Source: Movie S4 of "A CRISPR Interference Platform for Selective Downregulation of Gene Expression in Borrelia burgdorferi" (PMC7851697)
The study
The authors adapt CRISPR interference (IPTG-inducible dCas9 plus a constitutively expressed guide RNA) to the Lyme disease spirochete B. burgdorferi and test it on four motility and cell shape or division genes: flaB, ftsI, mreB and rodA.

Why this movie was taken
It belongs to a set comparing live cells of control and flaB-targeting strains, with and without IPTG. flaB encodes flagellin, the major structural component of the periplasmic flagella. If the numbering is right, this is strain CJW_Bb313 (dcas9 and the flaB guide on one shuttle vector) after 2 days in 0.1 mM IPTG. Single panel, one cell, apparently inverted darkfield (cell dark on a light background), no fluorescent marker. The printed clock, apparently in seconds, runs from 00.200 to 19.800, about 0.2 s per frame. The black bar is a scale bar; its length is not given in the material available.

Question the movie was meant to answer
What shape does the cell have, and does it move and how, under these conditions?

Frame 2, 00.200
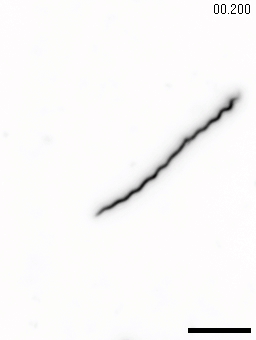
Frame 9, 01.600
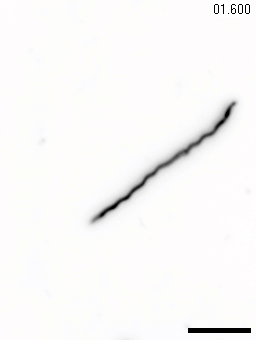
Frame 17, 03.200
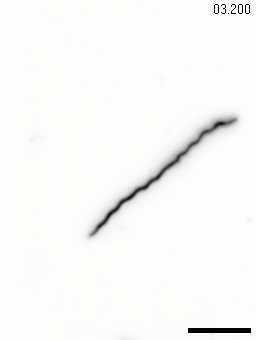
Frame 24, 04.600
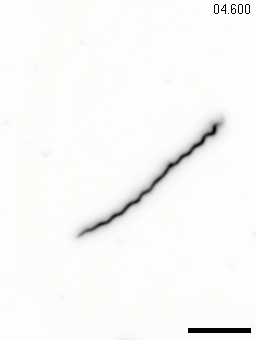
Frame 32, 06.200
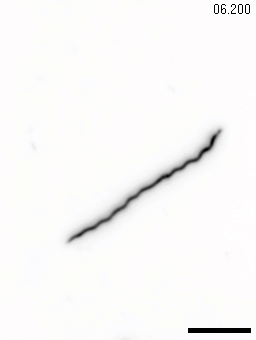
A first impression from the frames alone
The cell makes about three net turns in one sense as a nearly rigid body, but gains no thrust, and the roll does not track its drift. Seen: the kink, both end bends and the fine crests come round together. Near-identical poses recur at 0.2/4.6, 6.2/10.2 and 8.8/15.6 s. New comparison from pole positions on the contact sheets (roughly 0.05 bar error): the full turn from 6.2 to 10.2 s goes with almost no sideways shift. The pause from 12.4 to 14.6 s goes with about 0.1 bar sideways and 0.25 bar lengthwise. Roll therefore follows neither component of the drift, as steady cross-axis shear or rolling along the glass should. Inference: for a cylinder of about 0.15 um radius and 15-30 um length (assumed), free rotational diffusion would give roughly one turn rms or less in 20 s, so about 3.3 turns is a biased roll. The torque needed is tiny, only several kT. One or a few short residual flagella, counter-rotated by the cylinder, could supply it: a state with torque but no propagating wave. This would be an intermediate between swimming and the inert flaB null.

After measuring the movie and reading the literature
Flagellin-depleted Lyme spirochete rolls steadily but mostly drifts
In one movie, one Lyme disease bacterium from a culture depleted of flagellin turned about 3.4 times in one direction in 20 s like a stiff, slightly bent rod, while debris around it drifted the same way at nearly the same speed, so no swimming from the turning could be shown.

What is untested comes first. No motor-dead cell, fixed cell or bead at known depth exists in this set, S7 and S8 could not be opened, and the roll was measured in one cell. Cause and generality are therefore inference.

Borrelia is bent into a flat wave and driven by long periplasmic flagella. After two days of flaB knockdown the paper shows one cell with only stubs near the pole and another with several filaments at one pole and none at midcell. Residual flagella vary between cells.

Movie S4 shows a 29.8 um cell turning as a nearly rigid, slightly bent rod. Two shape modes hold 95% of the deflection, and phase advances 3.38 turns in one sense, with gross bends and fine wave agreeing. A rotor learned on the first half explains 89% of the second half. The reader's recurrences and pause are real.

The travel is mostly not the cell's own. It moves 1 um/s along its axis, also during the pause; bright specks move the same way at 0.8-0.9 um/s. Flow and stage drift cannot be separated. Against full independence, faint specks are slower, and one of three window lengths (2.2 s, n=9) gives a roll-linked axial slope of -1.35 um/turn, interval just excluding zero. The other two do not. A helix of this amplitude should gain only about 0.13 um/turn, so 'no thrust' is 'none shown'.

Thermal roll is excluded: the needed diffusion would make steps three times larger than seen. A bias of 5-10 kT plus thermal noise fits, although the pause is unusual under it (2-12% of runs). Shear of about 2 per s would also turn the cell. Simulated specks at that shear spread 0.66-0.90 um across the axis, against 0.35 observed, so it is disfavoured, on assumed depths. I give motors about 75%, shear about 12%.

The steady roll appears in 1 of 3 depleted cells: S5 flips fast and S6 is held at one end. Controls S1 and S3 change within single exposures, but S2 mostly does not.

The paper calls S4 'slowed' and already suggests too little force for translation; neither its figures seen (4, S5, S6) nor the passages read report roll. Counter-rotation and rotation without migration are known in spirochetes. What remains is a measured roll, a tiny implied torque and a drift correction, in one cell.

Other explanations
Thermal roll: under 1%. It would need D of 2 or more to reach p about 0.02, which predicts 0.2 s steps of 0.73 rad; observed 0.23.
Shear roll: about 12%. Needs about 2.1 per s. New test with synthetic specks through the same fit: at that shear, transverse spread after 1.2 s is 0.66 um (10-90%: 0.53-0.76) for specks within +-0.25 um depth and 0.90 (0.51-1.3) for +-0.5 um; no shear gives 0.27-0.31; observed 0.35. This disfavours the needed shear. Limits: speck depth, diffusion and lifetime were assumed; a shear near 0.5 per s is compatible; observed spread at 0.2 s (0.31) exceeds the model (about 0.18); and the stricter joint criterion (lags 4 and 6) failed even without shear, so it was uninformative.
Rolling on the glass: about 5%. Transverse slope intervals include both 0 and the 0.9 um/turn of no-slip rolling at 0.15 um radius, so not excluded.
Slow swimming as the main source of travel: about 5%. It needs 5.8 um/turn, above the 2.84 um pitch, and drift continues in the pause. A small thrust is not excluded: residual over bright specks is about 0.1 um/s, and the 2.2 s regression has the thrust sense.
Travelling wave without body roll: about 2%; gross bends turn with the fine wave.

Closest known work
Nearest, opened: PMC7851697, same cell: reports slowed movement and too little force for translation. Left as new: the turn count, rigidity test, torque estimate and the finding that most travel is shared with the medium.
PMC7225975 (opened): review; cylinder thought to counter-rotate against periplasmic flagella; Borrelia wavelength about 2.8 um, as here; a cited Borrelia model swims only if both flagellum ends are anchored. Same principle, no depleted cell.
PMC8837006 (opened): Leptospira with symmetric ends rotates without net migration. Same kind of event; other genus and cause.
PMC8609358 (opened): collar mutants, rod-shaped, short flagella in flcC, poorly or not motile by swarm plate; cell roll not found in passages read.
PMC11607428 (opened): flgV mutant, fewer and shorter filaments; cell roll not found in passages read.
Not opened: PMC13712777, PMC11750108, PMC3757020 (search openings); Motaleb 2000 and Li 2002 (reference lists only).

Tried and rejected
Display gain for specks: useless. First speck velocity estimate: window-biased toward zero. Single-speck tracks: mean axial velocity fell from -0.74 to -0.40 um/s as the linking radius grew, with persistent transverse spread of 0.38-0.45 um/s, i.e. less favourable to 'shared drift' and 'no shear' than the ensemble; few, short tracks, so not relied on. Faint specks: -0.54 to -0.80 um/s, also slower than the cell. Phase tracking of S5 and S6: no ring, counts rejected. Joint shear criterion: failed its own zero-shear case. Turn count alone: a non-rolling synthetic body gives false turns. Roll-drift correlations: at most 0.30. S7: limit reached. Rotation sense in 3D: undecidable from one projection.

